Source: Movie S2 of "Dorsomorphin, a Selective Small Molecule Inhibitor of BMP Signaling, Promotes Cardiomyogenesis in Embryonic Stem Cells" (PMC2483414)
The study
The authors treat mouse embryonic stem (ES) cells with dorsomorphin, a small molecule that inhibits BMP type I receptors, let them differentiate as embryoid bodies (EBs), and ask how this affects formation of heart muscle cells and other mesodermal lineages.

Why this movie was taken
It records the live appearance of a dorsomorphin-treated culture on a gelatin-coated plate. It is a single greyscale phase contrast view, with no fluorescence, no control panel and no labels. Where the text cites it, the cells are CGR8 mouse ES cells carrying DsRed-Nuc under the α-MHC promoter, given 2 µM dorsomorphin from day −3 to day 2 of differentiation; EBs were moved to gelatin-coated plates on day 4 and watched to about day 12. The caption itself does not state line, dosing window or day. Frame interval, playback speed and scale are not given; about 119 of 221 frames are distinct, so many repeat. The paper does not identify the individual dark or light areas.

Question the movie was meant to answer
Does any part of the culture move during the recording and, if so, where, in what manner and with what timing between regions?

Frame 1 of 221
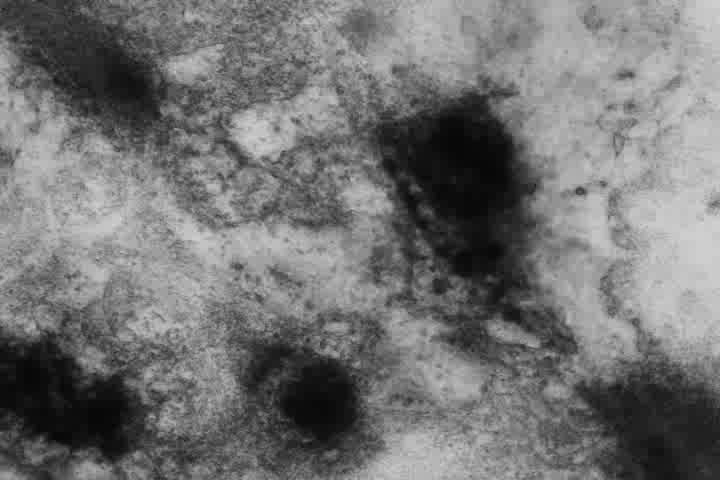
The culture is a set of embryoid body outgrowths: ES cell aggregates that have attached to gelatin and spread into a mixed tissue of differentiating cells. The darkest masses are probably thick, multilayered cores that pass little light. Between them cells form a granular, uneven sheet, which thins to a nearly clear area beside the large central mass. A strand-like band runs along one flank of that mass and into the surrounding sheet, so the mound and its neighbours appear to be physically continuous.

Dorsomorphin blocks BMP type I receptors and so reduces SMAD1/5/8 signalling. Because BMP can restrain or promote heart formation depending on stage, early inhibition could shift which mesodermal fates the cells take. In other ES cultures, young cardiomyocytes fire spontaneously: calcium enters, sarcomeres shorten, and gap junctions carry the excitation to coupled neighbours. Connected patches then beat together, while isolated ones keep their own rhythms. Passive tissue can also be tugged by a beating neighbour.

A single still shows anatomy but not contraction, and phase contrast cannot tell cardiomyocytes from other cells here. This frame therefore serves as the reference position: repeated shortening and return of a mound or strand would indicate beating, whereas a uniform shift of the whole field would suggest stage drift.

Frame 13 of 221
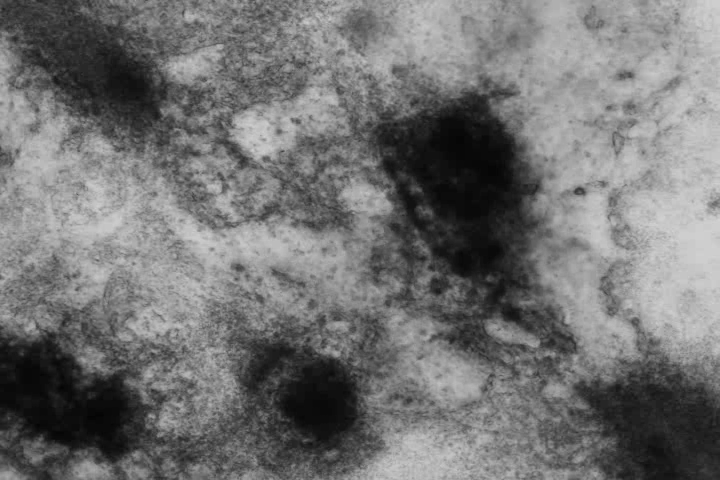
The tissue around the central mass contracts once in this interval, after holding its reference position for the first few frames. At about frame 7 the tissue between the lower tip and the round mound draws together, and thin tissue alongside the irregular dark mass beyond the round mound shifts at the same time. Three frames later the sheet beside the strand gathers inward, and the opposite flank of the central mass is pulled outward, away from its core, by about 2% of the mass's width. By the latest frame the strand itself slides off the mass into the sheet, and the fine diagonal line near the large pale area fades.

Both flanks thus move away from the core, toward shortening bands in the thinner tissue on either side, while the core and the round mound barely shift. That argues against stage drift and suggests the force arises outside the dark core. Cardiomyocytes excited one patch after another, each shortening as calcium rises, would explain the stepwise spread; the cells are not identified by phase contrast. Release is not yet visible.

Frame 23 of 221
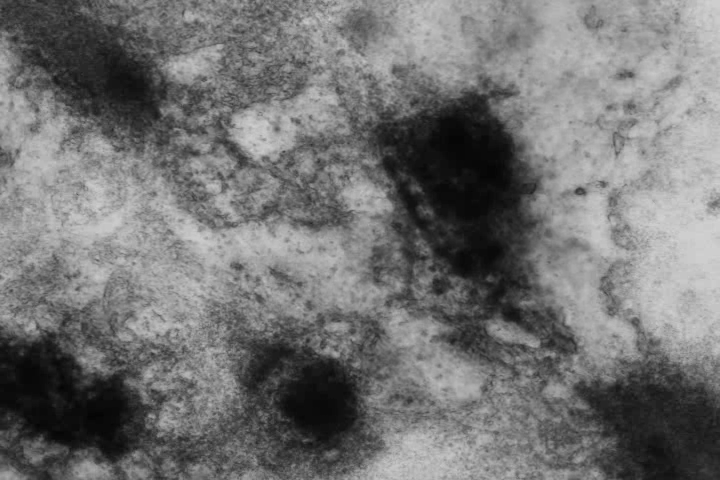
The tissue around the central mass finishes this contraction and relaxes, so a complete cycle is now visible. At first the shortening moves on: the strand reaches its farthest position away from the core, and tissue around and beyond the large pale area is drawn toward the strand's side of the sheet, while the opposite flank has already gone home. The whole region then recoils, and by the latest frame the strand, the sheet and the diagonal line are back at their reference places.

The regions release in roughly the order in which they were pulled, with the tissue beyond the large pale area last. A travelling band of shortening, rather than one simultaneous pull, is what slow spread of excitation through coupled cardiomyocytes would produce; calcium removal and elastic recoil would then return each patch to its resting length. The round mound stays still throughout, so it neither shortens visibly nor is dragged along. One cycle gives no rhythm, and the unknown frame interval gives no rate.

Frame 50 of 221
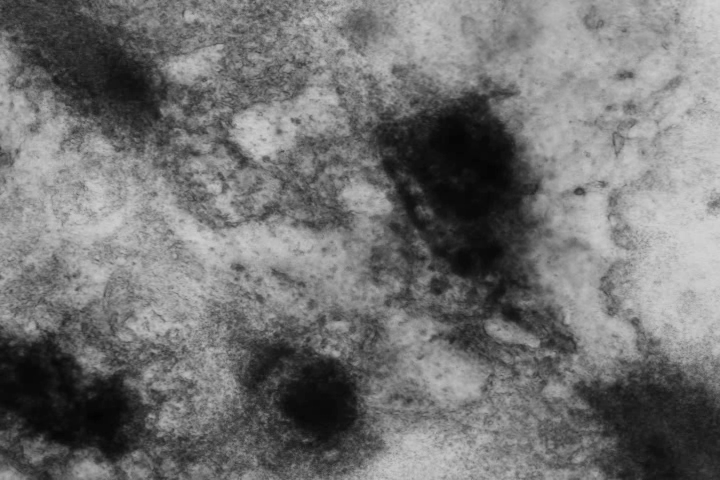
The tissue around the central mass rests, then contracts a second time. During the rest, another part of the culture moves: at about frames 30–39 tissue along the far margin of the irregular dark mass, beyond the round mound, shifts slightly and returns. At about frame 43 the tissue between the lower tip and the round mound draws together, again with thin tissue alongside the irregular mass. The opposite flank is pulled outward at frame 47, and by frame 50 the strand has slid away from the core into the sheet and the diagonal line has faded.

The sequence repeats the first contraction about 36 frames after it, region by region, which favours a spontaneous pacemaker driving coupled cardiomyocytes. The earlier movement at the far margin could be the start of the same excitation, reaching the sheet some 13 frames later by a slow route, or a separate focus with its own rhythm. The round mound and the core of the central mass barely shift.

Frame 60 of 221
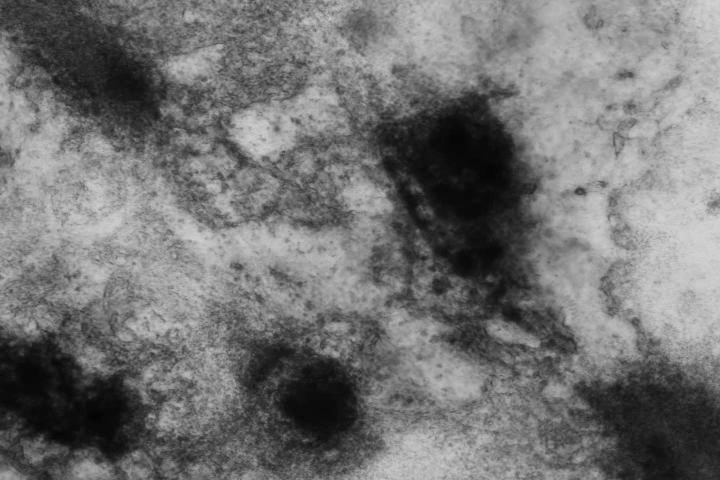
The second contraction passes through the sheet and is released. At frame 53 the shortening band lies along the strand and reaches toward the large pale area, so tissue beyond that area is drawn in just as the opposite flank of the central mass has already returned. Over the next frames the strand slides back onto the mass, the sheet's border with the large pale area moves away from it, and the diagonal line reappears. By the latest frame nearly everything is at its resting position.

Late activation and late release of the tissue beyond the pale area repeat the order of the first cycle. If cardiomyocytes carry the wave, each patch probably lengthens as its own calcium is removed, and stretched attachments help it recoil. The shortening zone travels through the sheet itself, so the sheet is more than a passive follower of the dark mass, although some of its parts must be stretched passively as neighbours shorten. The round mound and the outer core near the large pale area show no matching movement.

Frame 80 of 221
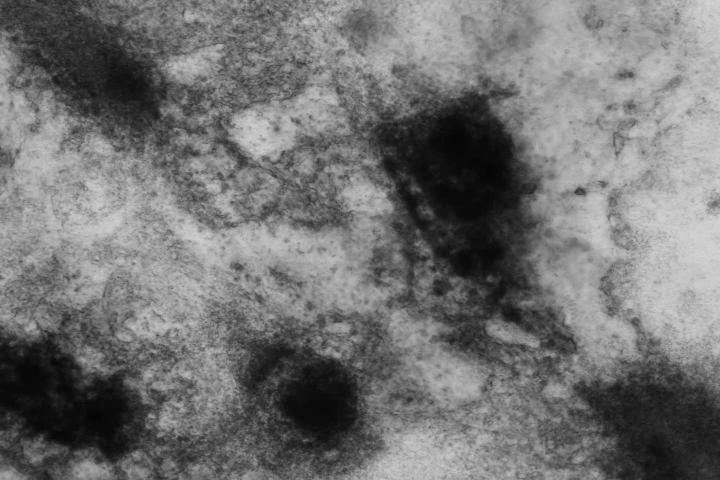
The central region rests while excitation probably builds elsewhere, and a third contraction begins at the end. The strand, sheet and diagonal line hold their resting positions from frame 60 to about frame 76. In that pause, tissue along the far margin of the irregular dark mass beyond the round mound shifts and returns, at about frames 63–76, with a much fainter shift following along that mass's flank. Then, at frames 77–80, the tissue between the lower tip and the round mound draws together, and thin tissue alongside the irregular mass moves with it.

The far margin has again moved before the tissue near the central mass, by about 14–17 frames. A repeated lead of this kind suggests one slow wave running through coupled cardiomyocytes, or two foci locked to each other, rather than independent rhythms. The onset comes about 37 frames after the last. The strand has barely begun to respond, and the round mound stays still.

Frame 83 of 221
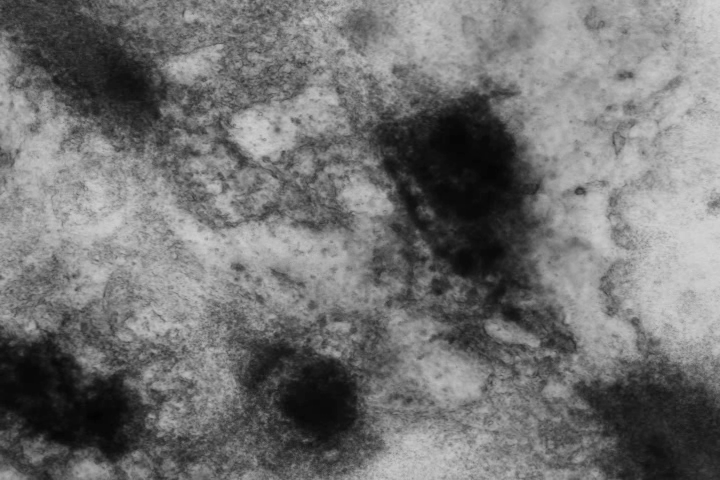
The third contraction spreads from the tissue below the central mass to both of its sides. Within these few frames the sheet beside the strand's lower end gathers toward a point in the sheet itself, and the opposite flank is pulled outward by about 2% of the mass's width toward a band in the thin tissue beyond it. Tissue past the mass's blunt end is drawn toward the same band. The pale patch beside the strand is displaced too, but the strand has not yet slid sideways and the diagonal line is still clear.

The dark core barely shifts although its edge does, so the mass is being stretched between two shortening regions instead of contracting toward its own centre. Cardiomyocytes in these thinner bands, firing a few frames after the tissue below, would explain this pattern: calcium rises, sarcomeres shorten, and attachments transmit the pull to the mass. Cells deep in the core could also contract without showing it. The round mound stays still.

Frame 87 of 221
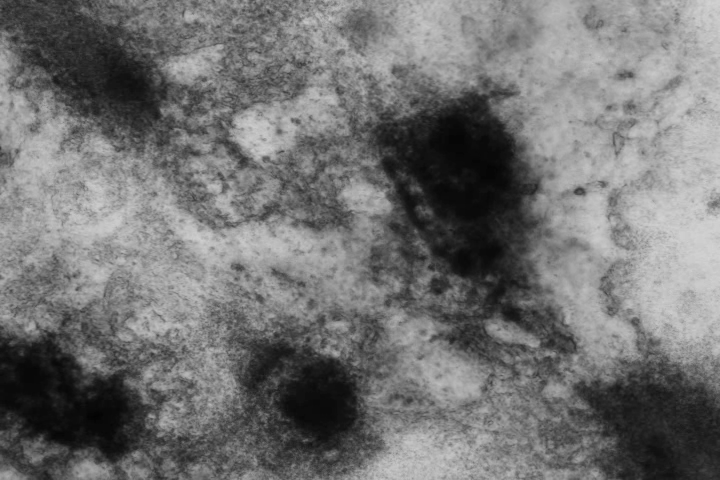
The shortening now runs up through the sheet alongside the strand. The strand slides away from the core into the sheet, while the sheet's border with the large pale area moves the opposite way, toward the mass, so tissue between them is being compressed from both sides; its area shrinks by roughly a tenth. The fine diagonal line fades as this happens. The opposite flank of the central mass is already returning.

The meeting of the two movements inside the sheet places a shortening zone there and makes it unlikely that the mass is simply hauling in a passive sheet. Successive activation of coupled cardiomyocytes would shift the zone in this way, with the first patches losing calcium and relaxing while later ones are still rising. A contractile strand cannot be excluded, but its sideways travel looks like being pulled by the sheet. The round mound remains still, although tissue right beside it is moving.

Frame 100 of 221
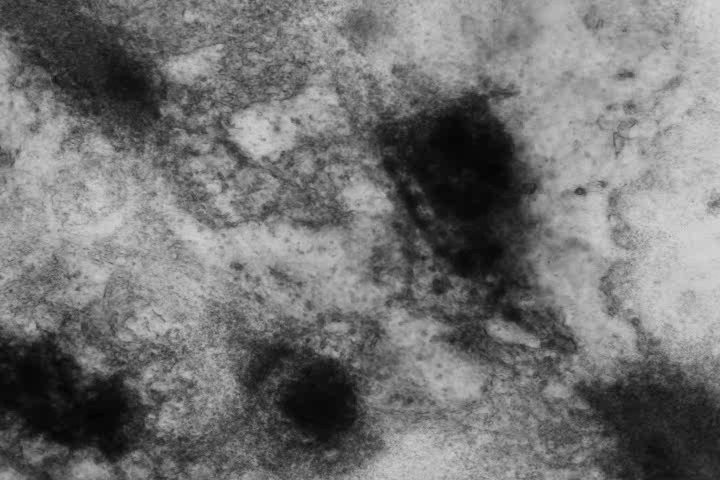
The third contraction reaches the tissue beyond the large pale area and then releases everywhere around the central mass. At frame 90 that distant tissue is drawn in fully and the strand is still displaced, while the opposite flank is home. The strand, the sheet border and the diagonal line then return, and the region is at rest by about frame 97. The refresh of fine texture at frame 91 changes sharpness but not position, so it does not account for this motion.

Three cycles have now followed the same spatial order of pull and release, as expected of spontaneously firing cardiomyocytes joined by gap junctions. Conduction is known to be particularly slow in cultures of stem cell-derived cardiomyocytes (PMC9031673), which could make such a sequence visible.

In the latest frame the far margin of the irregular dark mass beyond the round mound starts to shift again, while the central region rests. Local rest here is therefore not rest of the whole culture.

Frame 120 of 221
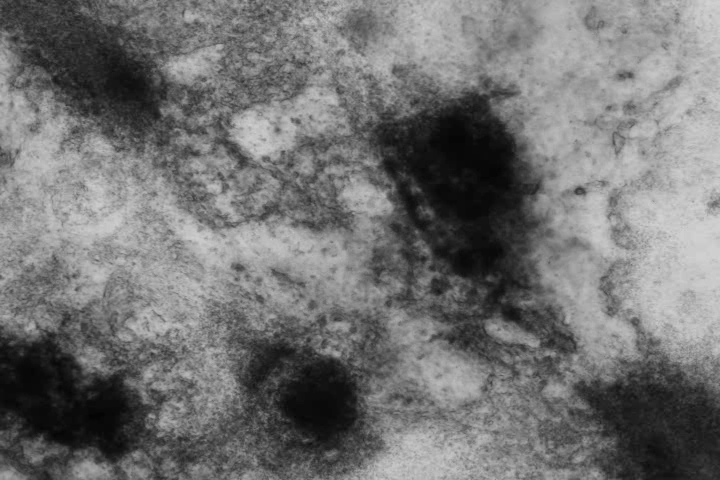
The culture goes through the next cycle in order, and a fourth contraction is under way around the central mass. First the far margin of the irregular dark mass beyond the round mound shifts and returns, at about frames 100–109, while the central region stays at rest. At frames 113–116 the tissue between the lower tip and the round mound draws together, together with thin tissue alongside the irregular mass. By the latest frame the sheet has gathered toward its shortening zone beside the strand, and the opposite flank is pulled outward by about 2% of the mass's width.

The tissue at the lower tip thus shortens first in this region and does not merely yield to a pull from the mass. The onset again comes about 36 frames after the last, a regular beat that suits a spontaneous pacemaker. The pacemaker could sit near the irregular mass or outside the view, with the wave arriving late at the central mass. The round mound stays still.

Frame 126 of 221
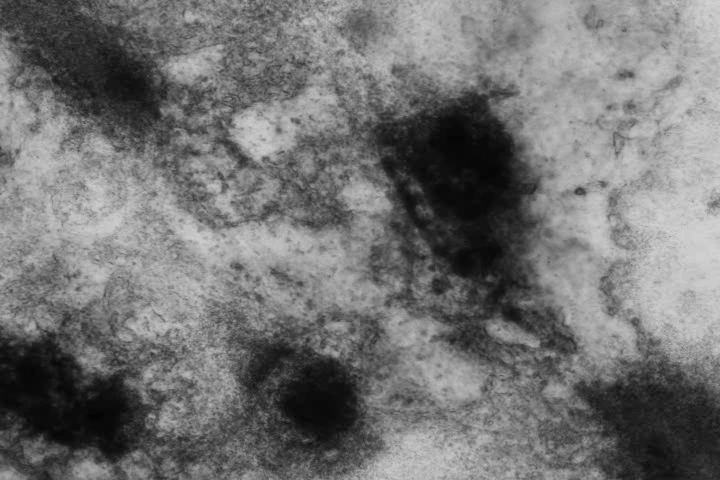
The fourth contraction moves from the central mass's flank and lower sheet into the upper sheet. At frame 123 the strand has slid away from the core, the diagonal line has faded and tissue beyond the large pale area is being drawn in. By the latest frame the opposite flank has largely returned and the tissue below is releasing, yet the strand and the distant tissue are still displaced.

Early and late regions are therefore at different stages of the same beat: relaxation has begun where shortening began first. A wave of excitation passing through coupled cardiomyocytes gives this directly, since each patch shortens and lengthens on its own calcium transient. A passive sheet dragged by the mass would instead be expected to let go when the mass's flanks do. The core of the mass and the round mound barely move, so the travelling pull runs through the thinner tissue around them.

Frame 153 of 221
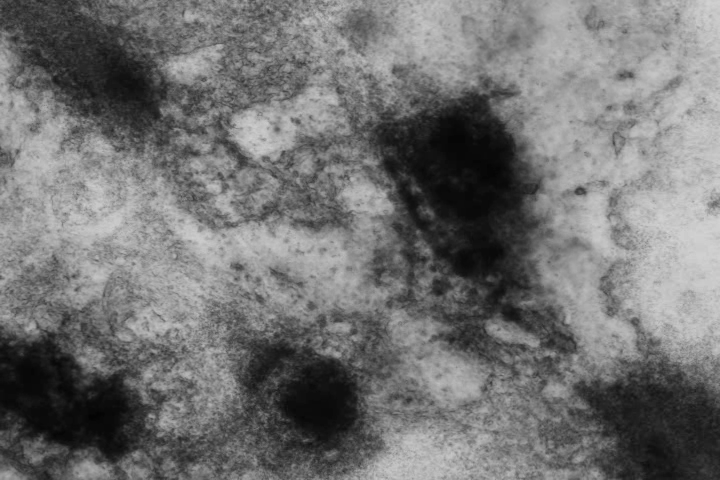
The fourth contraction ends, the central region rests, and a fifth begins. The strand, sheet and the tissue beyond the large pale area are home by about frame 133. At about frames 136–145 the far margin of the irregular dark mass beyond the round mound shifts and returns. At frame 150 the tissue between the lower tip and the round mound draws together, and by frame 153 the sheet gathers beside the strand and the opposite flank is pulled outward. The diagonal line is still clear, because the shortening has not yet reached the upper sheet.

The onset comes about 34 frames after the last, so the rhythm is regular within the coarse steps of the recording. The far margin keeps its lead, this time about 14 frames, which makes a chance coincidence of two independent rhythms unlikely. Slow conduction from one pacemaker, mutual entrainment of two foci, or a circulating wave could all hold such a fixed delay. The round mound stays still.

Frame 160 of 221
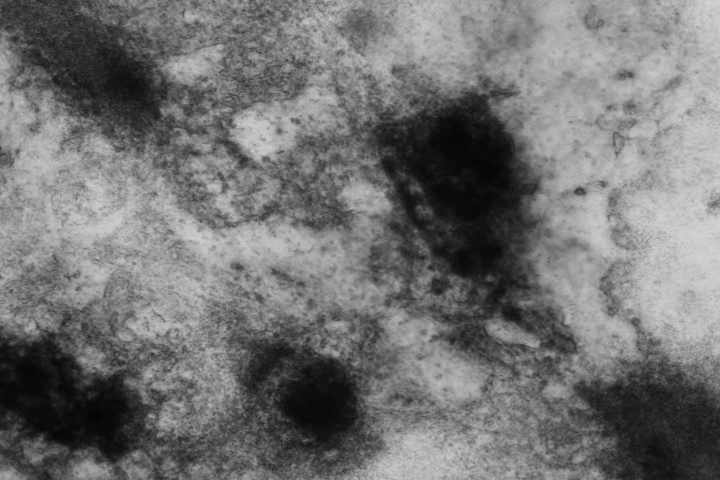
The fifth contraction travels up the sheet, repeating the earlier sequence. At frame 156 the strand slides away from the core while the opposite flank is still displaced. By the latest frame the strand is at its farthest, tissue beyond the large pale area has been drawn in, and the diagonal line has faded, whereas the opposite flank has returned. The darker lower lobe of the mass is also tugged slightly toward the sheet, in step with the strand.

The convergence sits inside the sheet and moves along it, so the sheet probably contains contractile cells, and the lower lobe and strand are drawn toward them. Cardiomyocytes activated one patch after another would explain both the lag and the early return of the flank. Passive stretch of tissue between patches also contributes, and motion alone cannot separate the two cell by cell. The round mound shows no matching movement although the sheet between it and the strand is among the most mobile tissue in view.

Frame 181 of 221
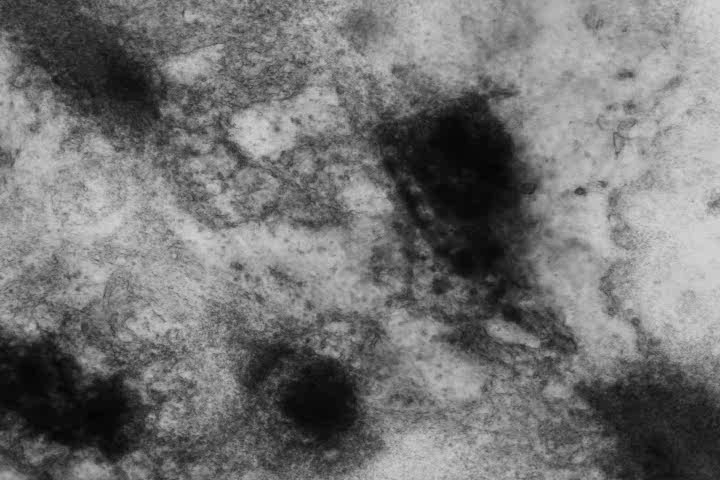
The central region completes its fifth contraction and rests, and the far margin of the irregular dark mass takes its turn. The tissue beyond the large pale area is among the last to let go, and by about frame 169 the sheet, strand and diagonal line are back at their resting places. The central region then stays still, but at about frames 173–180 tissue along the far margin of the irregular mass, beyond the round mound, shifts and returns as it did during the earlier rests.

The pause near the central mass is thus one phase of a cycle that is active elsewhere. If one wave links the regions, cardiomyocytes here are in diastole, with calcium back in their stores, while those at the far margin are shortening.

In the last frame, fine texture sharpens across most of the field without any displacement. Image refresh and tissue movement are therefore distinct, and the beats cannot be explained by the former.

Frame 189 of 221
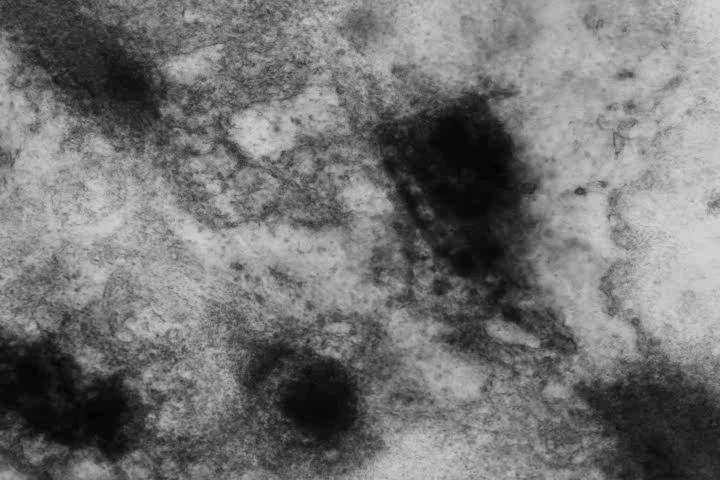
The tissue around the central mass begins its sixth contraction at about frame 186, after a rest. The tissue between the lower tip and the round mound draws together, and thin tissue alongside the irregular dark mass beyond the round mound shifts at the same time; both then hold. The opposite flank, the pale patch, the upper sheet and the diagonal line have hardly moved.

This is the first step of the order seen in every earlier cycle, and it comes about 36 frames after the previous onset. The far margin of the irregular mass moved about 13 frames earlier. If pacemaker-like cardiomyocytes set the rhythm, excitation has probably reached the cells below the central mass, whose calcium rises and sarcomeres shorten, while the cells beside the strand and beyond the opposite flank are still waiting for it. The round mound, lying between these early-moving tissues, stays nearly fixed, so it is either not contractile or too thick and well anchored to deform visibly.

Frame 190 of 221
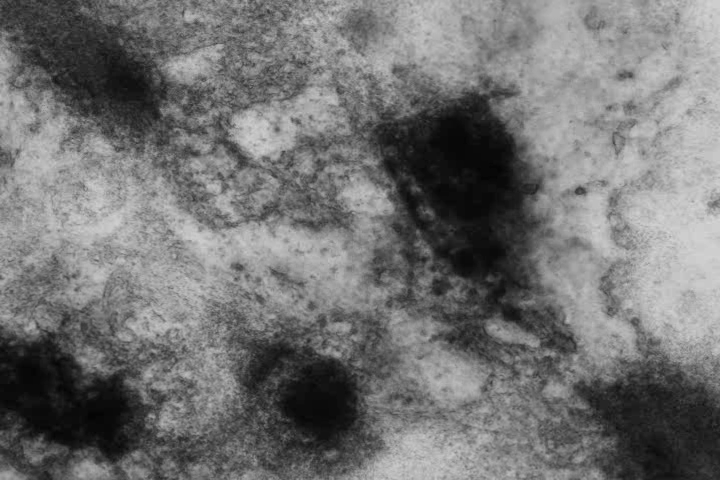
The sixth contraction spreads to both sides of the central mass within one frame step. The sheet gathers toward its shortening zone beside the strand's lower end, and the opposite flank is pulled outward by about 2% of the mass's width. Tissue past the mass's blunt end is drawn the same way, toward a band beyond the flank. The tissue at the lower tip, which had shortened first, now shifts direction toward the sheet. The border with the large pale area has only begun to move and the diagonal line is still clear.

The pull on each flank points away from the core, so the mass is stretched between two contracting regions; that is why the pale patch and the body on the far flank change their look. Coupled cardiomyocytes in the thinner tissue on each side, reached a few frames after those below, would account for the timing. Core and round mound barely shift, which rules out stage drift.

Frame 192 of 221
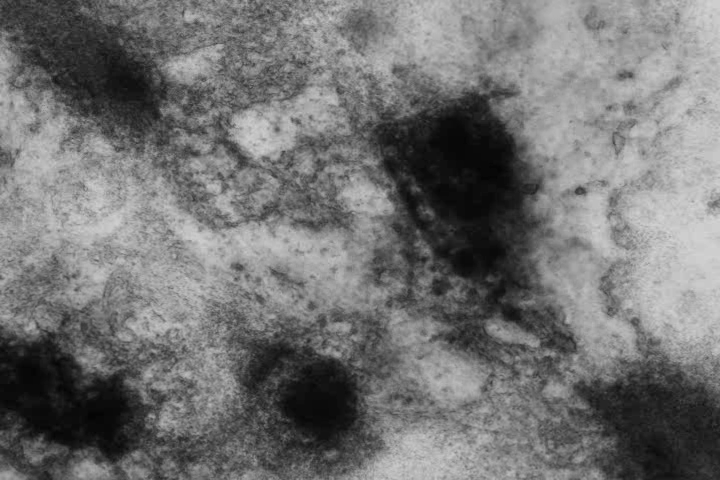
The tissue around the central mass holds this shortened position, with no further movement in these two frames. The sheet beside the strand remains gathered, the opposite flank remains pulled outward, and the tissue at the lower tip remains displaced. The diagonal line is still clear, so the upper sheet has not yet been reached.

The pause is too short to read as a plateau of contraction. The recording advances in steps of about three frames during a beat, with near-identical frames in between, so it probably shows one instant held on screen. What it does show is an intermediate stage of the wave: tissue below and beside the mass is active while tissue toward the large pale area still rests. In earlier cycles the shortening zone next moved up along the strand, carrying the strand away from the core.

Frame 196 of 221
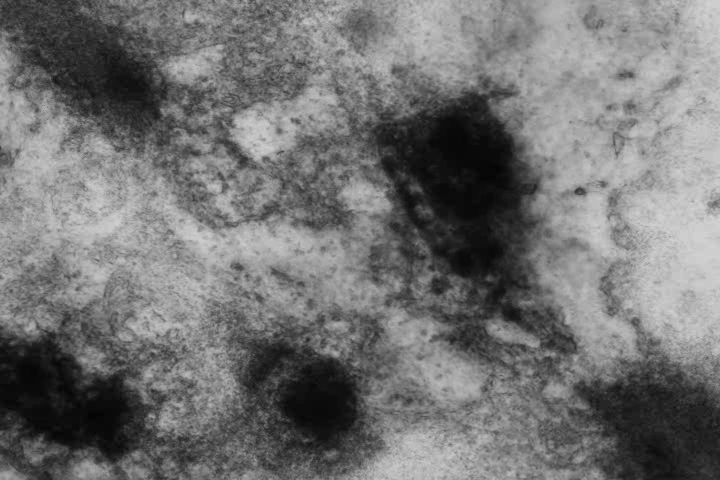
The sixth contraction moves up the sheet. At frame 193 the strand slides away from the core and the sheet's border with the large pale area comes toward it, so tissue between them is squeezed from both sides and the diagonal line fades. By the latest frame the strand is at its farthest, tissue beyond the large pale area has been drawn in, and the opposite flank has largely returned.

The upper sheet thus shortens about 7–10 frames after the tissue at the lower tip, as in the earlier cycles, while the first regions are already relaxing. Successive calcium transients in coupled cardiomyocytes give this overlap of contraction and relaxation within one beat. A purely mechanical delay, with slack taken up from a pulling mass, fits poorly because the shortening zone itself moves and the strand goes away from the mass. The round mound and the core keep their places.

